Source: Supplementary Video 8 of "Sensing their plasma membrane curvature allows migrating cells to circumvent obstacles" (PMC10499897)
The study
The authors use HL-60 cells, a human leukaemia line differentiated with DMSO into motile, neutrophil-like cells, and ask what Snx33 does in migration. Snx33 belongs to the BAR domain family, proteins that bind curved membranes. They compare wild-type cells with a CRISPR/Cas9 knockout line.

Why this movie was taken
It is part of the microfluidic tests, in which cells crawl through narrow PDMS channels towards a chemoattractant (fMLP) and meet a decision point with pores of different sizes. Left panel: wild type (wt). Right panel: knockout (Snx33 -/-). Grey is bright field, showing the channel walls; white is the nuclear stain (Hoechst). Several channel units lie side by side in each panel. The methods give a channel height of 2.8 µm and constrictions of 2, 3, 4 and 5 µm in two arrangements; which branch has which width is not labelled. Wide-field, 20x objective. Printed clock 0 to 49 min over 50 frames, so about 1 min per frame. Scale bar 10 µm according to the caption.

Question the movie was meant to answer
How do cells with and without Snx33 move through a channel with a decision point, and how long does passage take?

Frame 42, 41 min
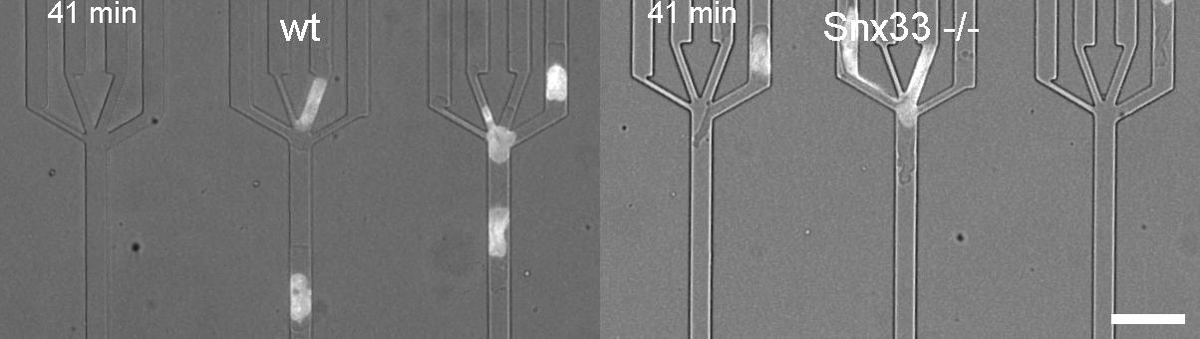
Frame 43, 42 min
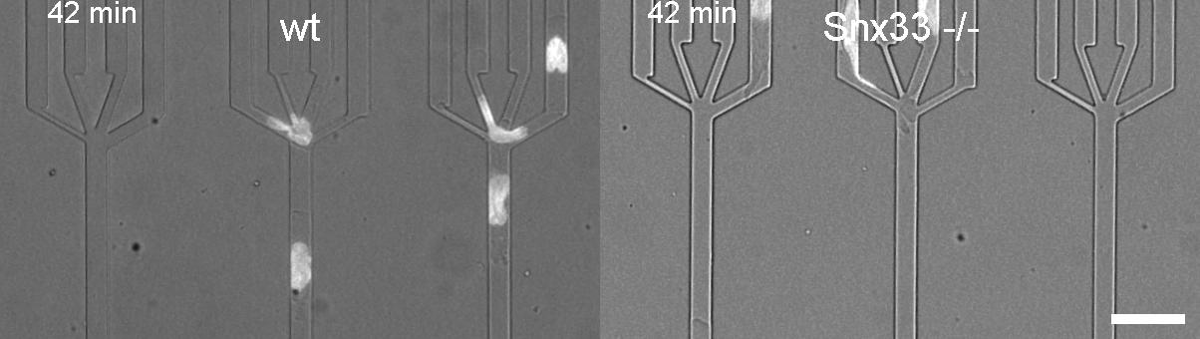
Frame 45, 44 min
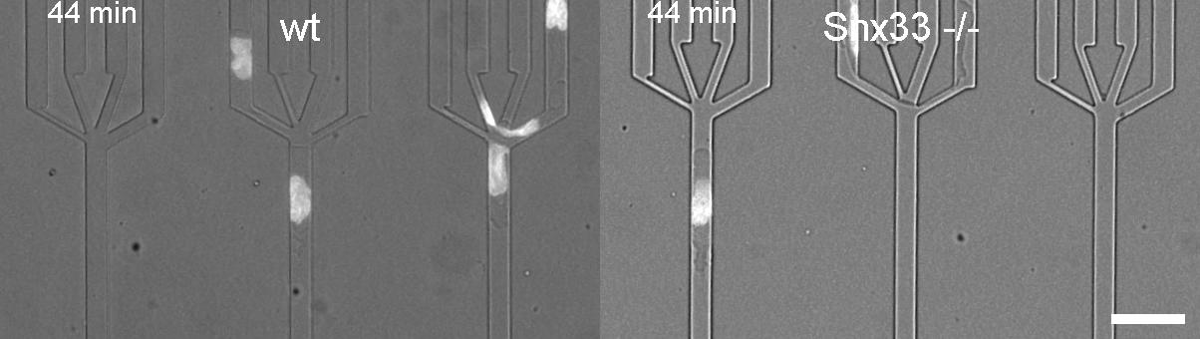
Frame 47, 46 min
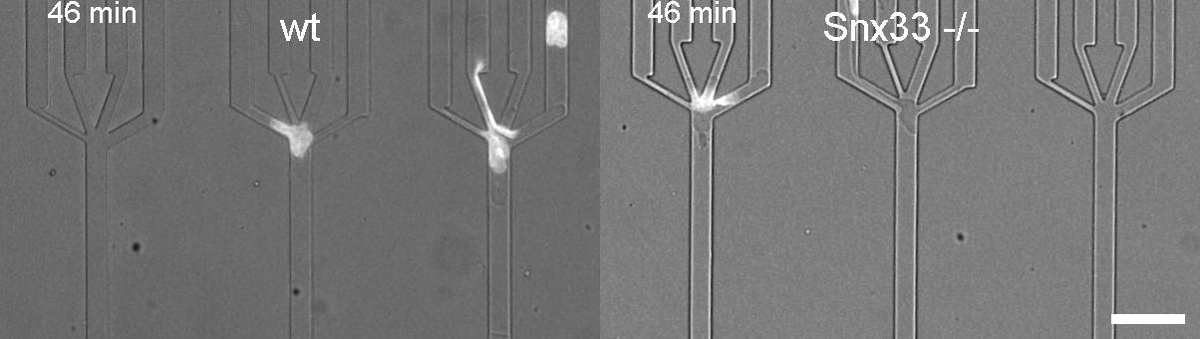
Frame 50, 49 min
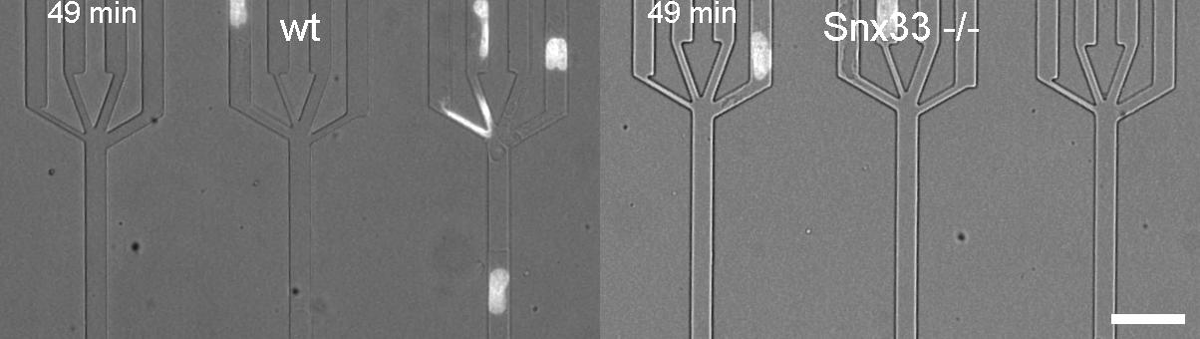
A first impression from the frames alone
A nucleus beyond the fork and the cytoplasmic edge behind it advance and retreat together. In the frames, the bright notched nucleus in the outer exit advances from 43 to 44 min, then drifts back by 46 min and further by 49 min. A rounded cytoplasmic edge behind it, previously read as the follower's rival front, advances over the same minute and draws back by 46 min. By eye the two steps are similar in size and the gap stays nearly constant. Confined cells nearly fill their channel, so a trapped fluid column could transmit motion. Inference: the follower's front may push the predecessor forward, and its retraction may pull it back, so the apparent start of a reversal could be passive. The alternative is that the edge is the predecessor's own rear, which would make the co-motion trivial and remove some evidence that fronts retract before nuclei. An earlier wild-type cell (35-36 min) also stalled in an outer exit while its follower probed that arm, and advanced once the follower had left.

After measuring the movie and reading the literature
Two queued cells briefly back up together
In one pair of cells in a narrow channel, the cell past the fork and the cell probing behind it advanced and then backed up in the same minutes, but the gap between them nearly doubled and other cells in the same movies back up with no retreating neighbour, so the idea that trapped fluid moves the front cell is untested and not supported.

The decisive tests, tracer beads between the cells, two membrane colours and second-scale frames, cannot be run on these files, and the tests that could be run mostly speak against the fluid reading.

A wild-type cell leaves the fork by the far-right arm. A second cell arrives, splits its nucleus between two arms, and sends a front after the first. The shared turn is real: from 43 to 49 min the leading nucleus steps -18, +8, +9, +6, +13, +4 px (negative is forward) and the edge behind it -13, +8, +15, +13, +27, +12 px; r = 0.94, but over six steps in one pair. The edge is very probably the follower's: it moves with the follower's nuclear lobe (r = 0.96, four steps), looks like a front, and withdraws to the junction.

The constant gap fails: 45, 50, 50, then 56, 63, 77, 85 px. The edge spans about half the exit at 44-45 min, so a sealed piston is doubtful. The leading cell's exit speed, at most 28 px/min, is below its own 52-68 px/min in the feeder, so no push is needed.

Backing up is not tied to a retreating follower. Of 14 wild-type exit passages in this movie, 3 nuclei move back by more than 5 px; one returns through the fork at 64 px/min while the other cell is still far behind and advancing. Video 9 has two more, wt x=144 and KO x=681. Of three Video 9 pairs examined closely, one co-moves (x=882) and two do not: at x=430 the follower backs 67 px in a minute while cells ahead stay, and at x=560 the front cell backs while the follower advances or is nearly still. Those pairs straddle a constriction, so they rule out only obligatory coupling.

Against my reading: the same-minute turn, x=882, and near neighbours that step together above shuffles (rho 0.47 against 0.09) and more than distant ones (0.33 against 0.13).

The best account is independent motility, perhaps with contact: a losing front retracting in the follower, a pause and reversal in the predecessor. Granules on the exit side of its nucleus fit reversed polarity, which is inference. Losing-front retraction, channel reversal and fluid displacement ahead of neutrophils are published. The source paper reports passage times and 2D contacts, not this; its Supplementary Fig. 12 could not be seen. One ordinary-looking event remains.

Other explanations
1. Trapped fluid pushes and pulls the predecessor (about 10%). For: same-minute turn, gap 45-50-50 px; neutrophils drive beads ahead of them in 5x5 µm channels (PMC7220926); x=882. Against: gap grows to 85 px; the edge spans half the exit, so a seal is doubtful; forward speed is below the cell's own feeder speed; at x=430 a follower backs 67 px in a minute while the cells ahead move 0-2 px; at x=560 the front cell backs on 6 steps of 6-27 px while the follower advances or is nearly still. Those pairs straddle a constriction that may hold cells or block flow, so they refute obligatory coupling only.

2. Contact or a tether drags the predecessor (about 10%). For: its tail reached about 80-100 px behind the nucleus in the feeder, so contact is possible; streaks lie behind the front cell at x=882. Against: no tether seen here, gap stretches.

3. Edge is the predecessor's own rear (about 4%). For: gap lies within its tail length. Against: front-like curvature, match with the follower's lobe, withdrawal into the junction. If true the co-motion would be trivial.

4. Drift or frame artefact (under 1%). Against: registration within about 1 px; other cells do not share the motion.

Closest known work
Nearest, opened: PMC7220926. Confined neutrophils move fluid and beads ahead (28 µm cell, 23 µm bead, 5x5 µm channel), and close followers take alternate branches. Same: fluid displaced in confinement, follower switching arm. Differs: beads or red cells, not a living cell ahead; no pull-back in the passages read. What would be left as new is only a living cell ahead being pulled back, which is not shown here.

PMC10150694 (opened): HL-60 losing fronts at bifurcations retract; the asymmetric-obstacle analysis considered only cells without neighbours.
PMC8595366 (opened): HL-60 reversal in straight channels, light-induced.
PMC11495937 (opened): imposed flow reverses tightly confined, mostly tumour, cells within 30-40 min, by actin.
PMC10695941, PMC5161303 (abstracts only): contact inhibition in 1D.
PMC12140350 (abstract only): pioneer cells in deformable confinement.

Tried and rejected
Texture of the gap (fluid or cytoplasm?): plain variance was raised over empty channel (2.6-3.6 against 2.1), which would favour cytoplasm; band-passed, only slightly raised and close to the adjacent exit. Undecided.

Video 9 pair correlation as proof of coupling: near neighbours correlate best, but distant ones do too, the constriction slows both cells, and only 9 track pairs lie in the 80-120 px class; the 15-80 px class is not significant (rho 0.35, p = 0.08, 5 track pairs). The x=801 frame-18 'backing' looks like a tracking error and was not used.

A supposed stall at 19-22 min in wt unit 1 was two different cells.

Frames one minute apart cannot order cause and effect. Searches for hydraulic coupling between neighbouring confined cells found no direct match.

